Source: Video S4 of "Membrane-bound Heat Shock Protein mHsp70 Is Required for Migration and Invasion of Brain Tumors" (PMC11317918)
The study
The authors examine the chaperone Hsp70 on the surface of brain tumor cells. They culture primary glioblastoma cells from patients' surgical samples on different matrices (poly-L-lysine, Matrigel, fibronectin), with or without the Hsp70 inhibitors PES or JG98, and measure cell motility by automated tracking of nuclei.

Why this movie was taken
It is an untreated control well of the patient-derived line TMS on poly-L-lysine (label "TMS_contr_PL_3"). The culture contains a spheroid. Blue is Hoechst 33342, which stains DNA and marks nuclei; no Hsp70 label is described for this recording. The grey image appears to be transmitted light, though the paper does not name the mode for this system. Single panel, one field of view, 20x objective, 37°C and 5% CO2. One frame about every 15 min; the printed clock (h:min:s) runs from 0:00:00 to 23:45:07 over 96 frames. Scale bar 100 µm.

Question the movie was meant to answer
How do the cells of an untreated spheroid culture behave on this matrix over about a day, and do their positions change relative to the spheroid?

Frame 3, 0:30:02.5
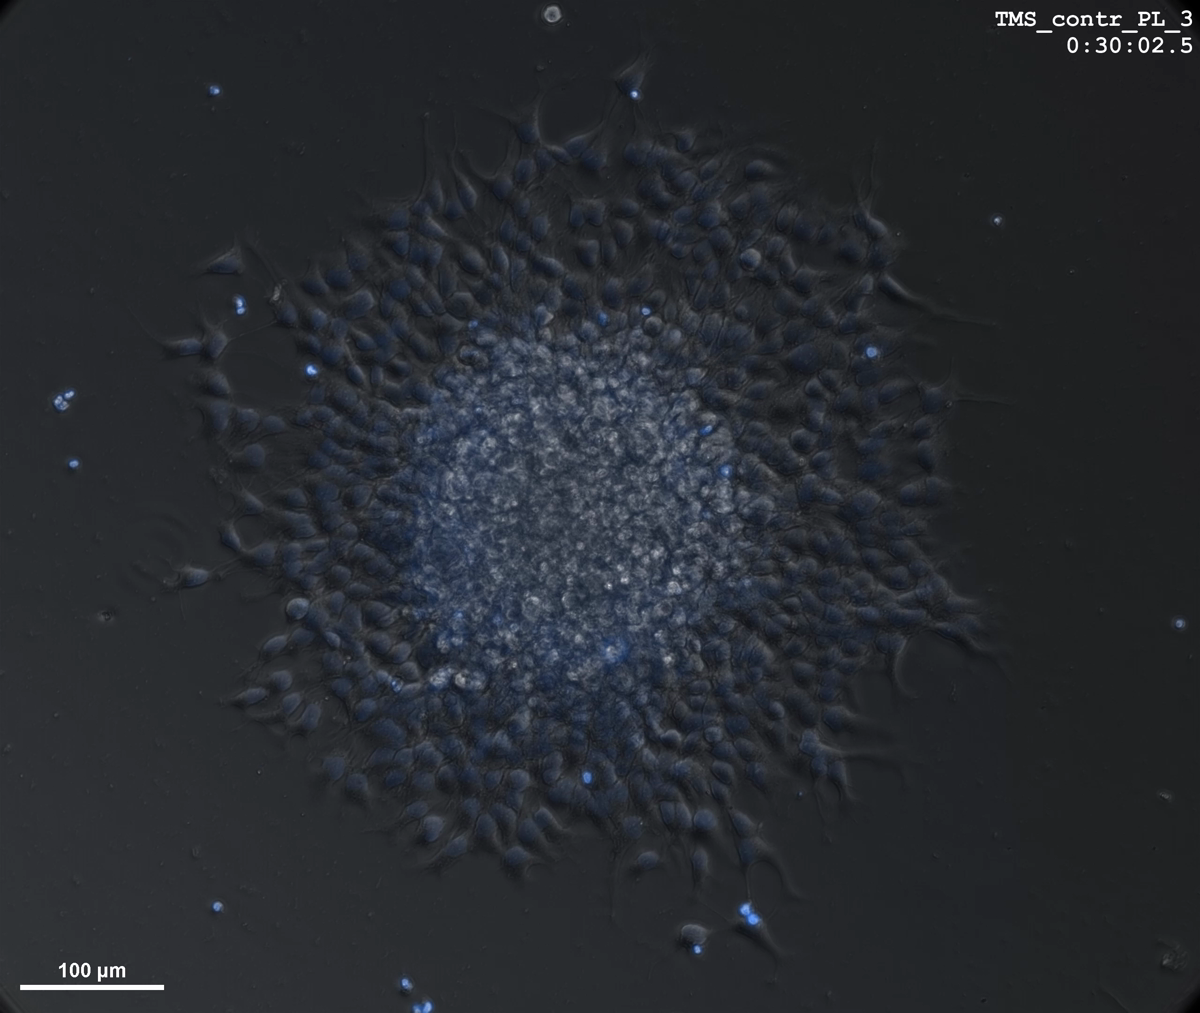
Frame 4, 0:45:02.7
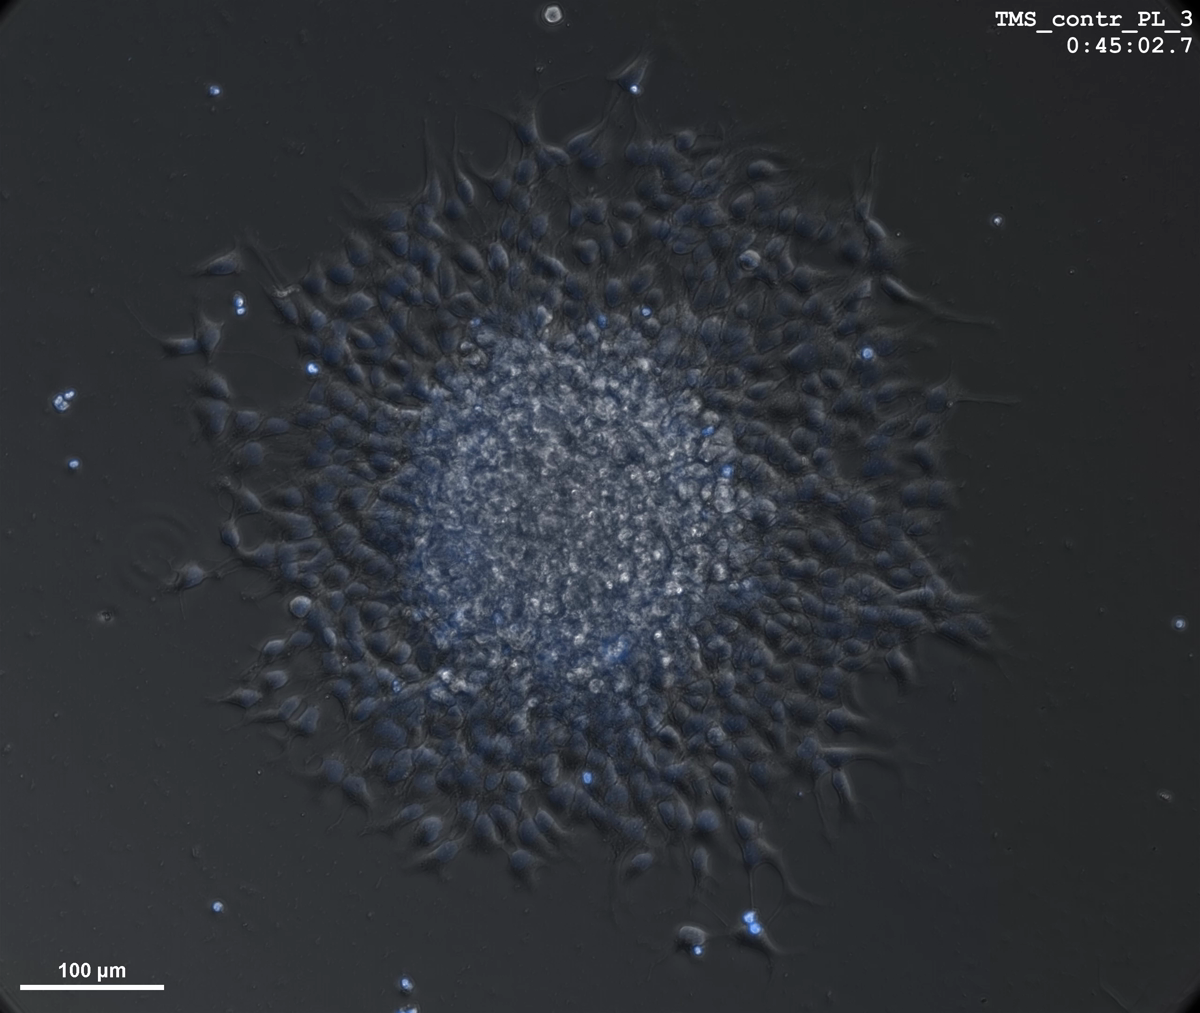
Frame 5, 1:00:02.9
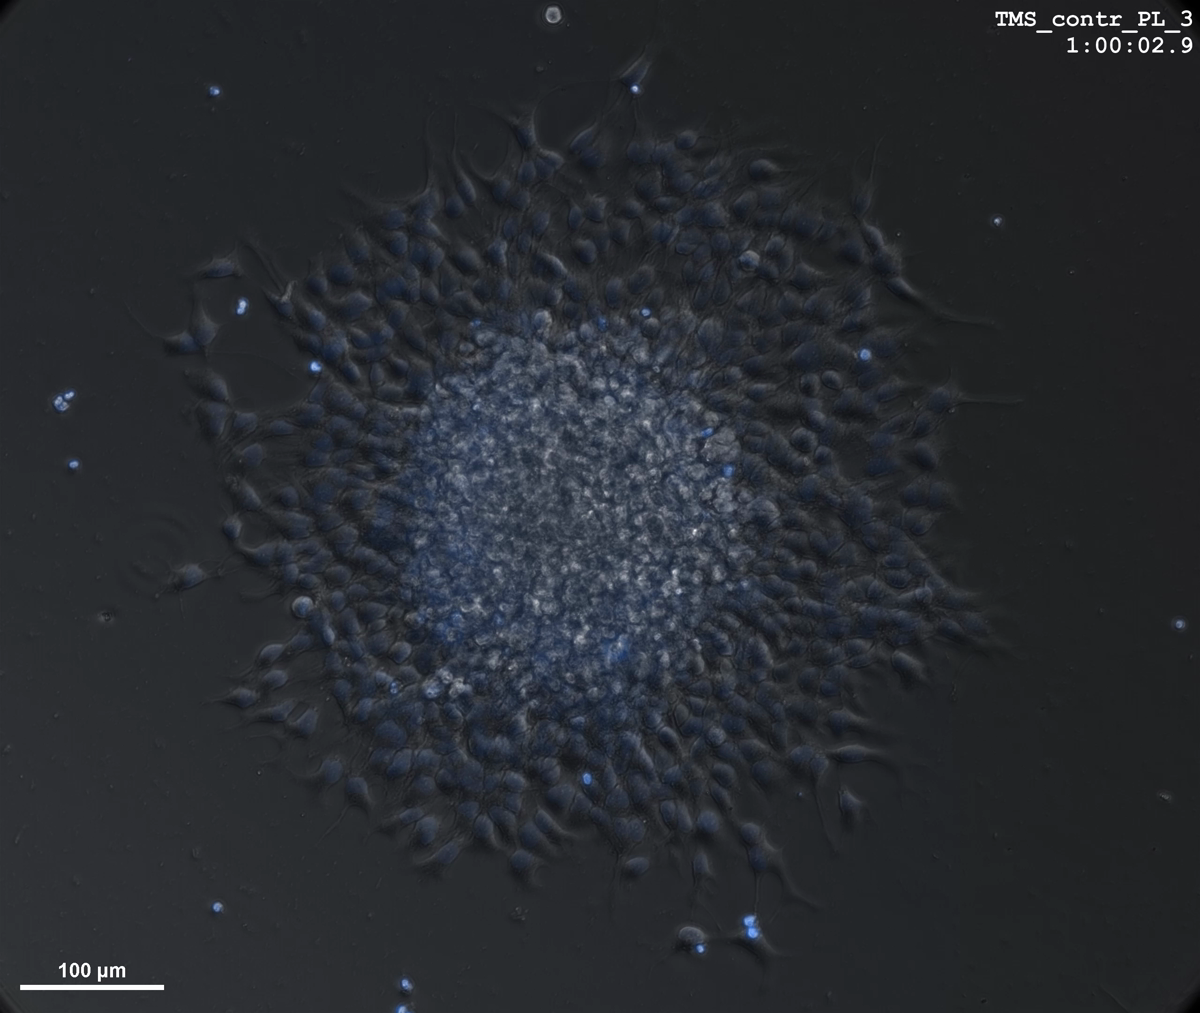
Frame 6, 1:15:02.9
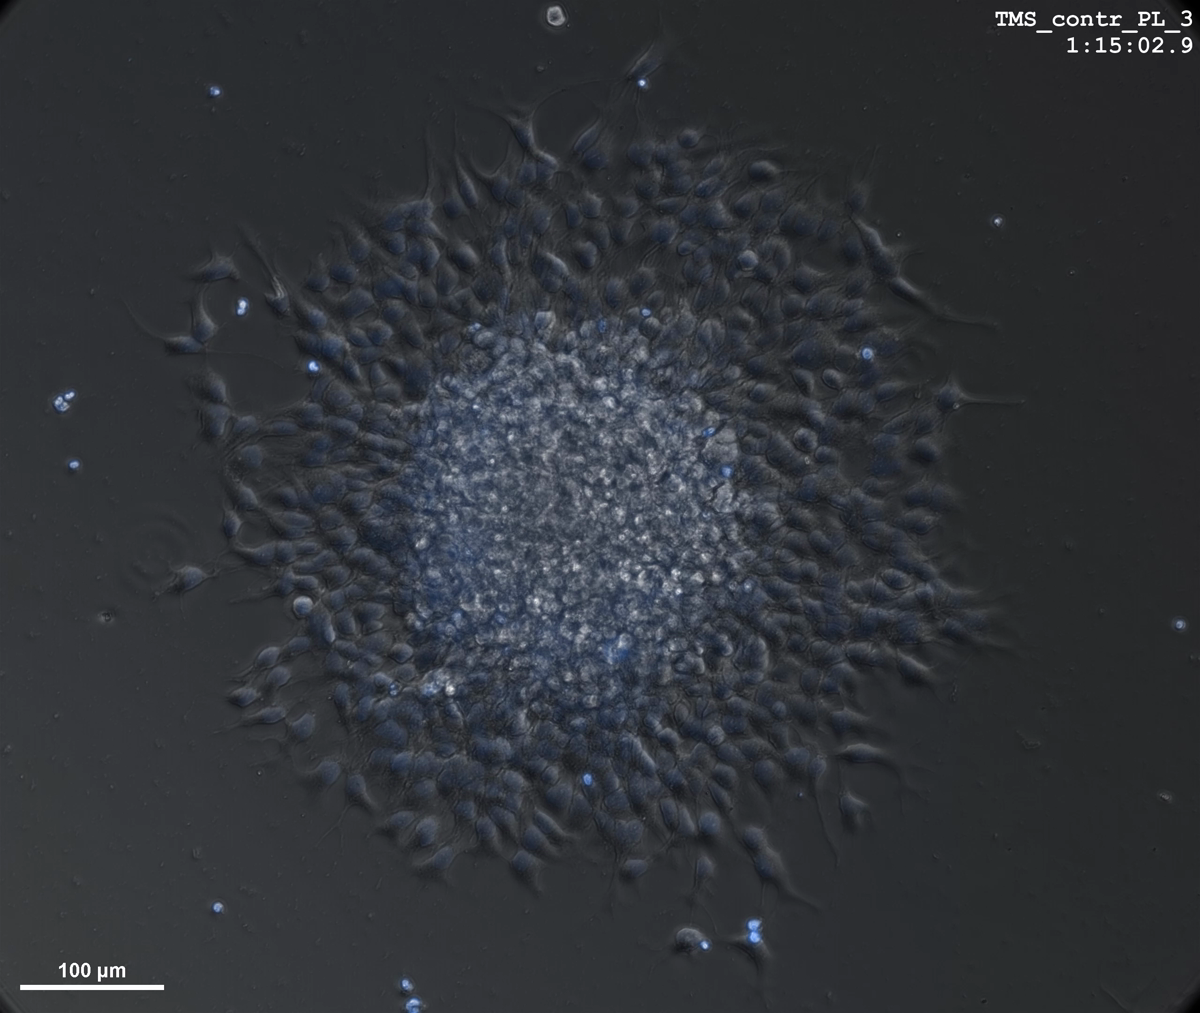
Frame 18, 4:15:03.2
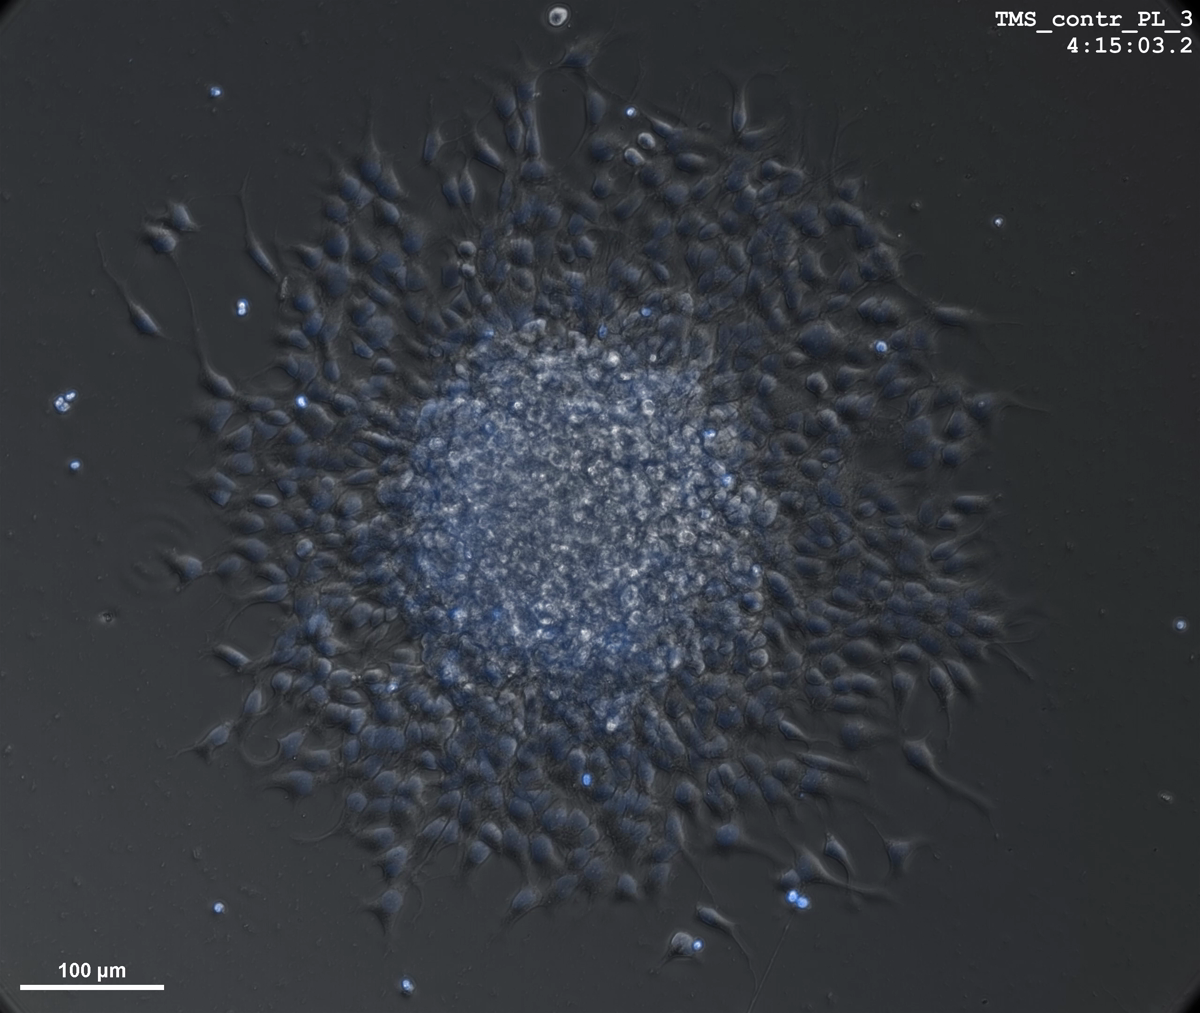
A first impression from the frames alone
Rounded phase before division ranges from about 1 h to 7.5 h, and the longest cases come late. In the first two hours cells split about an hour after rounding. Later ones take over four hours (lower-right ring, divided 14:30), about 7.5 h (lower-left ring, divided by 19:15) and about 4.5 h (upper right, divided 22:45), although some late cells still take about an hour. Long mitosis that still ends in two daughters suggests a checkpoint delay rather than death. Cumulative light and Hoechst stress, or chromosome-attachment defects in this tumour line, are plausible causes. If so, the control well is not physiologically neutral for motility comparisons.

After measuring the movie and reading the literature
Tumor cells take longer to divide during filming
In one untreated glioblastoma culture, ten cells that rounded up to divide in the first six hours split within about 1 to 2.3 hours, while 4 of 17 cells that rounded up after ten hours stayed round for 3.5 to 7.5 hours before they split or began to split.

Cells that divide round up, line up their chromosomes, then split. The first reader claimed that in this untreated glioblastoma spheroid the round stage lasts about an hour at first and up to 7.5 h later. I used a classifier to propose rounded cells and scored each frame by frame.

The cause cannot be tested here: no dye-free or dim-light movie exists, and S5 and S6 yielded no scorable division.

The observation itself holds in the 27 cells counted. Ten that rounded in the first six hours divided after 1.0-2.25 h (median 1.25). Seventeen that rounded after ten hours had a median of 2.25 h, and 4 of 17 exceeded 3 h: 3.5, 4.25, 4.25 and 7.5 h. Rank tests separate the groups (p=0.003, or 0.015 with the earliest plausible rounding, under which one early cell reaches 3.25 h; log-rank p=0.004). The share of very long cells alone does not (p=0.26). The change is a step; late cells show no further trend, and two still took 1.25 h. One unblinded reader and one spheroid are the limits.

The long cells are true mitoses: 3 of 4 gave two daughters and the fourth was separating in the last frame. DNA shape suggests slow alignment in many late cells: an elongated, plate-like mass came within one frame of rounding in 8 of 10 early cells, but took five frames or more in 9 of 15 late cells (p=0.010). Plate tilt and single-cell errors make that score rough, and two slower early cells were delayed after the plate formed. Checkpoint activity is inferred. Round does not always mean dividing: one cell stayed round about 2.75 h and re-spread.

Light plus Hoechst is my leading cause, at 0.45. Nuclear blue roughly doubles, cells were excited at 405 nm every 15 min, and blue light is known to delay alignment without killing (PMC10620154). U251 glioblastoma controls filmed by DIC take about 50 min (PMC8306299). Against it, brightness does not predict duration among late cells (p=0.50), and two of the slowest cells were dim. Intrinsic segregation defects and culture ageing remain serious rivals.

The paper, as far as read, reports no mitotic timing; it excludes mitotic cells from manual tracks, and Figure 6 and the S11 caption show speed and straightness. This is a new case of a known kind. It cautions that cells in one control well may have changed during recording; whether motility comparisons suffer is untested.

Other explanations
1. Intrinsic segregation defects of an aneuploid line, early sample short by chance (0.25). For: fast and slow divisions side by side late; two dim cells at 4.25 h; over-3-h proportion not significant (p=0.26). Against: rank tests p=0.003-0.015. No karyotype or lagging-chromosome test possible at this compression.
2. Culture ageing: medium, crowding, nutrients over 24 h (0.2). For: tracks time, and time keeps more of the partial correlation (0.35) than blue (0.26). Against: no direct evidence; distance from core does not predict duration (rho 0.30, p=0.13).
3. Hoechst chemistry without light: inside the 0.45 light/dye estimate, not separable here.
4. Rounding that is not mitosis: 0.05 for the long cells, because 3 of 4 gave two daughters and the fourth was separating. It does occur: one excluded cell stayed round about 2.75 h and re-spread. The 2 censored cells could still be of this kind.
5. Detection, window or scoring bias as sole cause of the shift (0.1). Unblinded scoring; masked core; incomplete census. Length bias applies to early cells too.

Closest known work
Nearest, opened: PMC10620154 (passages read): intense blue light prolongs mitosis and delays chromosome alignment in RPE1 cells without death. Same: prolonged mitosis, late alignment in many cells, division completed. Differs: 488 nm, H2B-mNG, no Hoechst, 3-min intervals, controlled light doses.
PMC8306299 (passages read): U251 glioblastoma controls in DIC average about 50 min from rounding to segregation onset; a drug gave about 22 h in a prometaphase-like state. Same measurement. Differs: established line, drug.
PMC11468280 (passages read): Hoechst 33342 at 57 nM inhibits proliferation (abstract); no light effect at its own settings, which speaks against light being always harmful. No mitotic timing in the passages read.
Not opened: PMC8718804 (abstract start), blue light alters PC3 motility, mitotic delay not a sensitive measure; PMC5962532 (abstract), SiR-Hoechst causes DNA damage response.
Left as new: only the case itself, an early/late lengthening in one patient-derived spheroid used as an untreated motility control.

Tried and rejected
A bright-disc linker followed every cell body; a ring-gradient filter missed a visible mitotic cell. Leave-one-track-out test of the final classifier: each of 21 labelled tracks reached a best score of at least 0.73, but this covers only cells already found. Rejected or null: dose effect within late cells (p=0.50), steady rise within late period (p=0.43), distance from core (p=0.13), over-3-h proportion (p=0.26), time correlation under conservative rounding (p=0.11), all a check. Rejected as mitoses: permanently round, re-spreading and apoptotic cells. S5/S6 scoring failed. Lagging chromosomes cannot be judged at this compression.

